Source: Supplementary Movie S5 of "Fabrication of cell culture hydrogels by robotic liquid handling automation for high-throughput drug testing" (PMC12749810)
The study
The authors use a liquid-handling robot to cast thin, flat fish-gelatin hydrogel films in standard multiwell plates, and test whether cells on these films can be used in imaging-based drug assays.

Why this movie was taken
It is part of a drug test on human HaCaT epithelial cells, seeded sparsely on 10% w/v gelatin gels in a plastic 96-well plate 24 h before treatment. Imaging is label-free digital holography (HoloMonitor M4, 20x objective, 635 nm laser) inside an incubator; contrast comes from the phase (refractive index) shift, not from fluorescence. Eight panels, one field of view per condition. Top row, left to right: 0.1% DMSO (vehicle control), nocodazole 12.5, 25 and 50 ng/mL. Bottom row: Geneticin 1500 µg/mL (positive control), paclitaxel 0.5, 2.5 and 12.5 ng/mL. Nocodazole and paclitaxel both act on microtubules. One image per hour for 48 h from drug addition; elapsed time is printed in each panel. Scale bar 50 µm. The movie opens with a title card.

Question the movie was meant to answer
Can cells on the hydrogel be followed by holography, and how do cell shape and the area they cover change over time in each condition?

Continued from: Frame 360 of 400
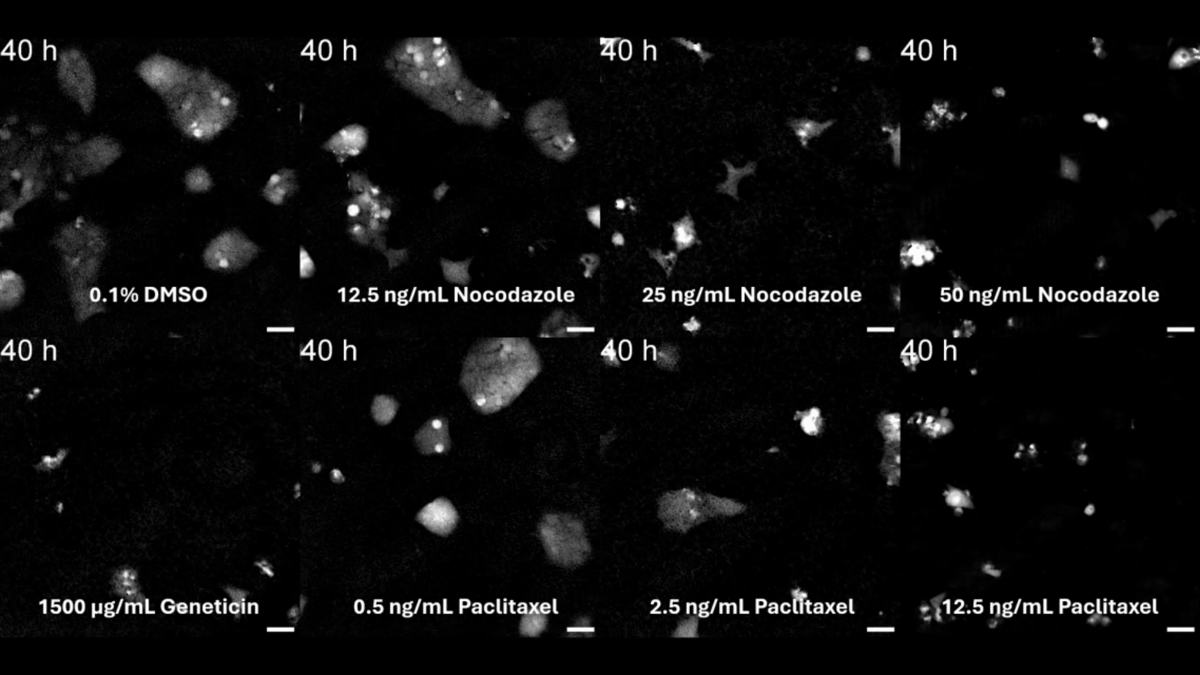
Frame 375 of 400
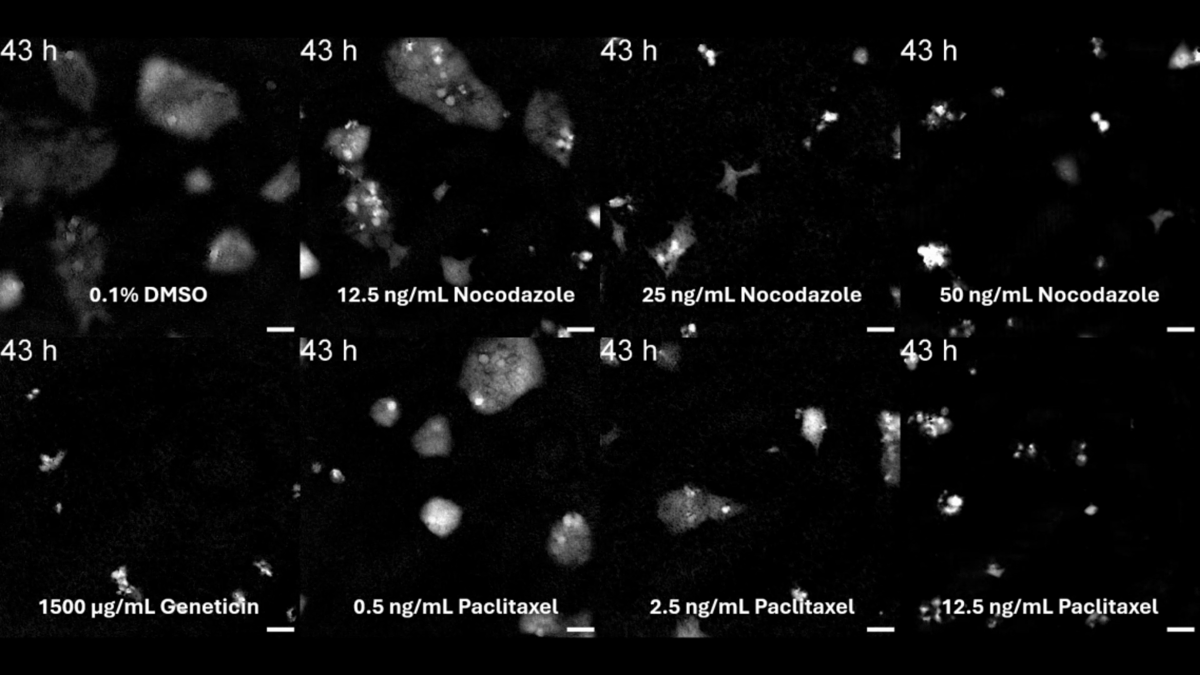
Drug-free keratinocytes are restoring smooth, continuous spreading, so the patchiness of the large DMSO sheet at 40 h was temporary. It loses its thick bodies and is one broad, thin sheet with its neighbour by 43 h, while the joined tapered patch smooths too. The tapered control regains a smooth outline, but a patch below the sheet turns patchy.

Geneticin cells that had stayed spread now collapse. The broad patch, flat but lumpy at 41 h, is a narrow, thick cluster by 43 h, and a triangular cell shrinks in the same interval. Loss of adhesion proteins that are no longer replaced would fit this delay, though death by another route is not excluded.

At 25 ng/mL nocodazole, a cell still extending a thin process at 41 h collapses into small, thick bodies by 42 h and leaves a remnant, suggesting rapid loss of adhesion under actomyosin tension. Two neighbours there become continuous, probably through contact.

At 0.5 ng/mL paclitaxel, one patch absorbs its marginal bodies, consistent with rounded cells rejoining it, while a flat polygon gains a thick body. At 2.5 ng/mL, the lobed cell regrows a tapered edge. The paired bodies at 50 ng/mL nocodazole remain unspread, and 12.5 ng/mL paclitaxel cells stay compact.

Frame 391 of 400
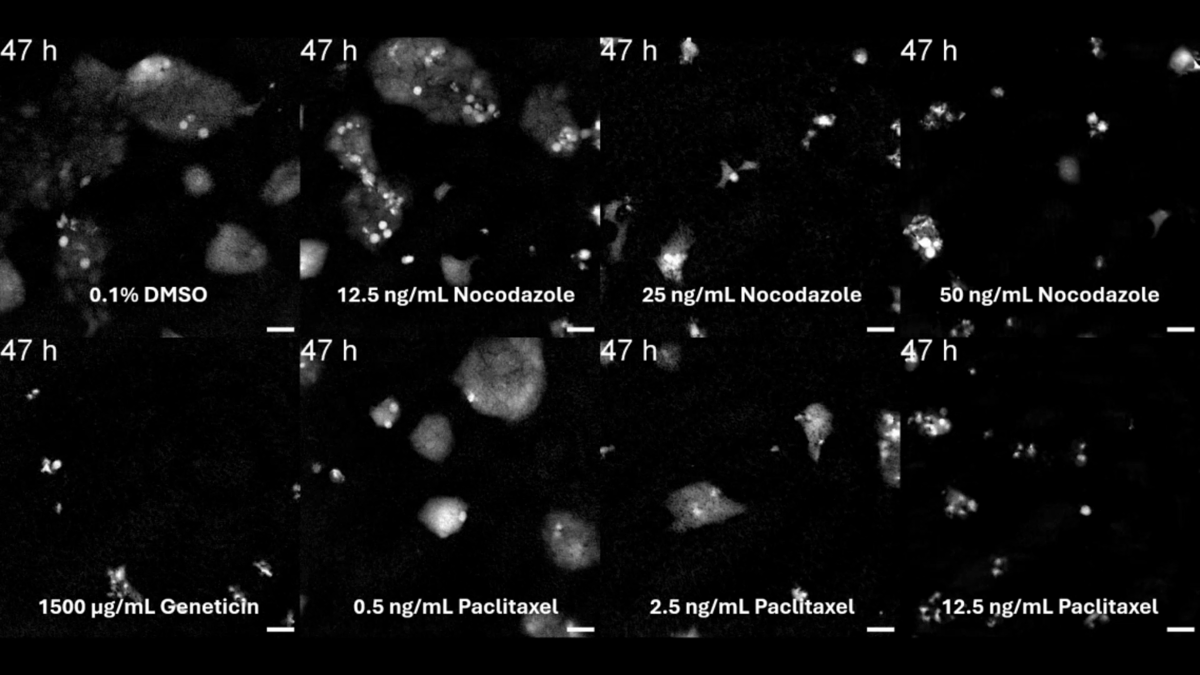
Contact-making continues where keratinocytes still adhere, while rounded cells at the highest doses fail to regain a smooth spread shape. In DMSO, the large tapered patch broadens and meets a neighbouring patch and the thin sheet by 46–47 h, while extending a thin process on its free side. The patchy island below draws in its margin, leaving several thick bodies.

At 12.5 ng/mL nocodazole, two patchy islands join by 44 h and stay joined despite many persistent round bodies, so rounded cells do not prevent contact by the rest. At 2.5 ng/mL paclitaxel, the joined pair loses its waist, consistent with contact consolidation, and at 0.5 ng/mL the broad island smooths.

The star-shaped cell at 25 ng/mL nocodazole retracts around a thick body. At 50 ng/mL, the long-lived pair becomes several lobes by 47 h, favouring blebbing or fragmentation over two viable daughters. The edge group there loosens and turns uneven, as does a 12.5 ng/mL paclitaxel cluster; weak respreading or loss of dense contents would fit. In Geneticin, the last elongated cell, still tapered at 44 h, is a cluster of small bodies by 47 h, and the broad collapsed one does not recover.

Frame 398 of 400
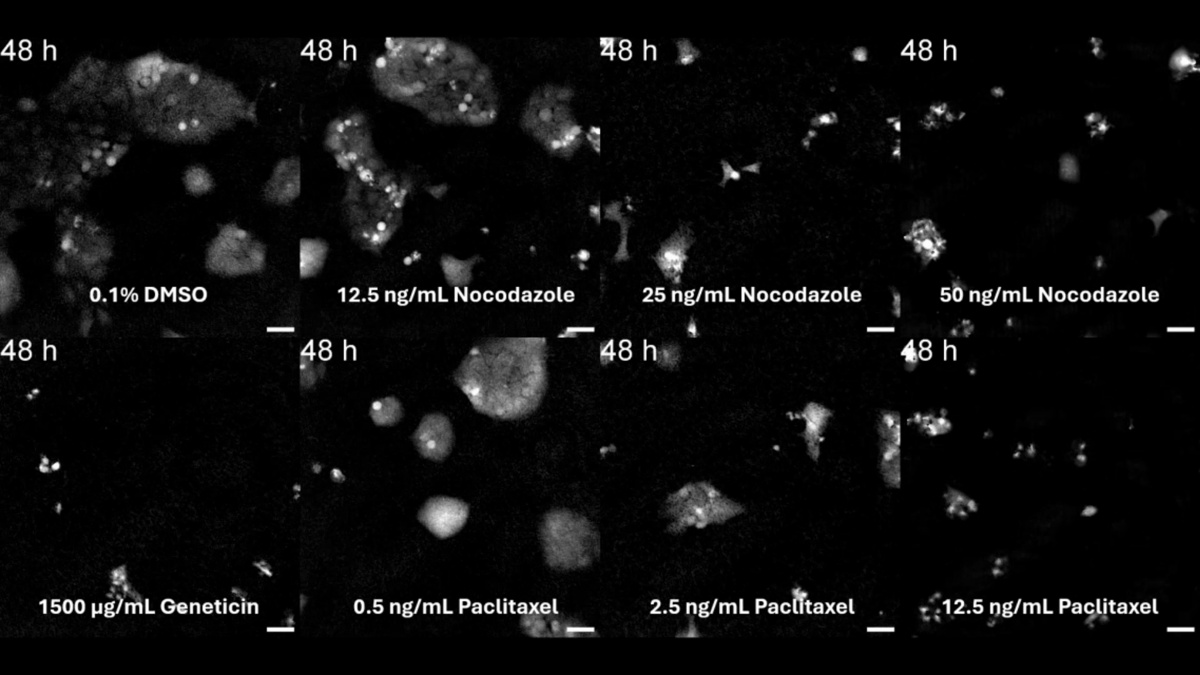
Keratinocytes in DMSO, 12.5 ng/mL nocodazole and 0.5 ng/mL paclitaxel end as cohesive multicellular islands. At 48 h the broad 0.5 ng/mL island shows a mosaic of units roughly 20 µm wide, and rounded or oval units appear in the DMSO sheet. Many thick bodies on the islands are about 15–20 µm, whole-cell size, so they are probably cells that have rounded, in mitosis or otherwise, rather than blebs.

At 0.5 ng/mL, one patch loses its thick bodies and another gains one; cells rounding and respreading, perhaps through mitosis, would explain this. The 12.5 ng/mL nocodazole islands stay joined and carry the most round bodies.

The 2.5 ng/mL paclitaxel patch turns lumpier. Cells at 50 ng/mL nocodazole, 12.5 ng/mL paclitaxel and in Geneticin remain mostly small and compact. Covered area now stands near 30% of the field in DMSO, 27% at 12.5 ng/mL nocodazole, 20% and 9% at 0.5 and 2.5 ng/mL paclitaxel, 6–7% at 25 and 50 ng/mL nocodazole, 4% at 12.5 ng/mL paclitaxel and 2% in Geneticin. Area thus falls toward higher doses, but one field each, with unequal starts, cannot separate slowed growth from death.

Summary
HaCaT keratinocytes grip the gelatin, spread by actin protrusion, round up for mitosis or under contraction, and then respread. Where this cycle continued, it built islands. At 0 h most patches were small and separate, though one already covered about 5,600 µm². Brief rounding and respreading occurred in every condition. In DMSO it often lasted about an hour, as mitosis would. Area in DMSO, 12.5 ng/mL nocodazole and 0.5 ng/mL paclitaxel rose steadily from the first 8 h and patches merged, visibly from about 16–22 h in DMSO; by 48 h internal mosaics indicated multicellular islands. Division is the probable source of much of this growth. Thick bodies of about 15–20 µm are whole-cell size, so the lobed clusters are mostly groups of rounded cells.

At 25 and 50 ng/mL nocodazole and 12.5 ng/mL paclitaxel, groups stayed small and many clusters never re-formed a smooth sheet, although some respread after hours of rounding; 2.5 ng/mL paclitaxel was intermediate. Geneticin cells changed little for most of the movie, then collapsed one after another, near 20, 27, 42 and 45 h, without recovering, consistent with blocked protein synthesis.

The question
Holography follows these cells clearly: individual patches on the gel can be recognised hour by hour from 0 to 48 h. Covered area rises about seven-fold in DMSO (4 to 30% of the field), five-fold at 0.5, three-fold at 2.5 and hardly at 12.5 ng/mL paclitaxel (3.2 to 3.8%); it rises four-fold, two-fold and 1.2-fold at 12.5, 25 and 50 ng/mL nocodazole, and falls by a fifth in Geneticin. Shape changes from small, angular forms to broad islands only where area grows. At 12.5 ng/mL paclitaxel the summed signal rises by about half until 20 h, then falls below its start, suggesting growth without spreading followed by loss.

The limits are real. Each condition has one field, starts were unequal (12.5 ng/mL paclitaxel was already rounded; 12.5 ng/mL nocodazole had most area), thin DMSO sheets lie near background, display brightness is uncalibrated, and phase fails in the thickest material. It does not separate arrest, death and detachment. The authors' plastic-plate recording shows the same broad dose order for both microtubule drugs, with weaker growth at 12.5 ng/mL nocodazole. Dose dependence is well supported as a pattern, but not statistically established.

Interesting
1. Islands at 12.5 ng/mL nocodazole accumulate round, thick cells (about 12 at 0 h, about 31 at 48 h), nearly three times as many per covered area as in DMSO or 0.5 ng/mL paclitaxel, yet they still expand. Mitosis may be prolonged but completed; dying cells carried on the island are an alternative. Confidence: fairly high for the pattern, low for the cause. Test: H2B and tubulin imaging every few minutes, with a caspase reporter.

2. At 50 ng/mL nocodazole, one small flat cell keeps its place from 0 to 48 h and is never seen to round. It changes little until about 28 h, then roughly doubles its area, to about 1,800 µm², as its signal nearly doubles too. It may be enlarging while arrested in interphase. A quiet cell at 12.5 ng/mL nocodazole hardly grows, whereas a small DMSO cell increases its signal about six-fold. Confidence: fairly high for the growth, low for mechanism. Test: FUCCI, p21 staining and DNA content, then drug washout.

3. Also at 50 ng/mL nocodazole, one patch is rounded from about 7 to 15 h, respreads by 17–18 h, enlarges about three-fold, rounds into two bodies at 38 h and ends lobed. Mitotic slippage followed by a second, failed mitosis would fit; repeated contraction of a few cells is an alternative. Confidence: high for the sequence, low for the cause. Test: H2B imaging with ploidy measurement, and myosin inhibition.

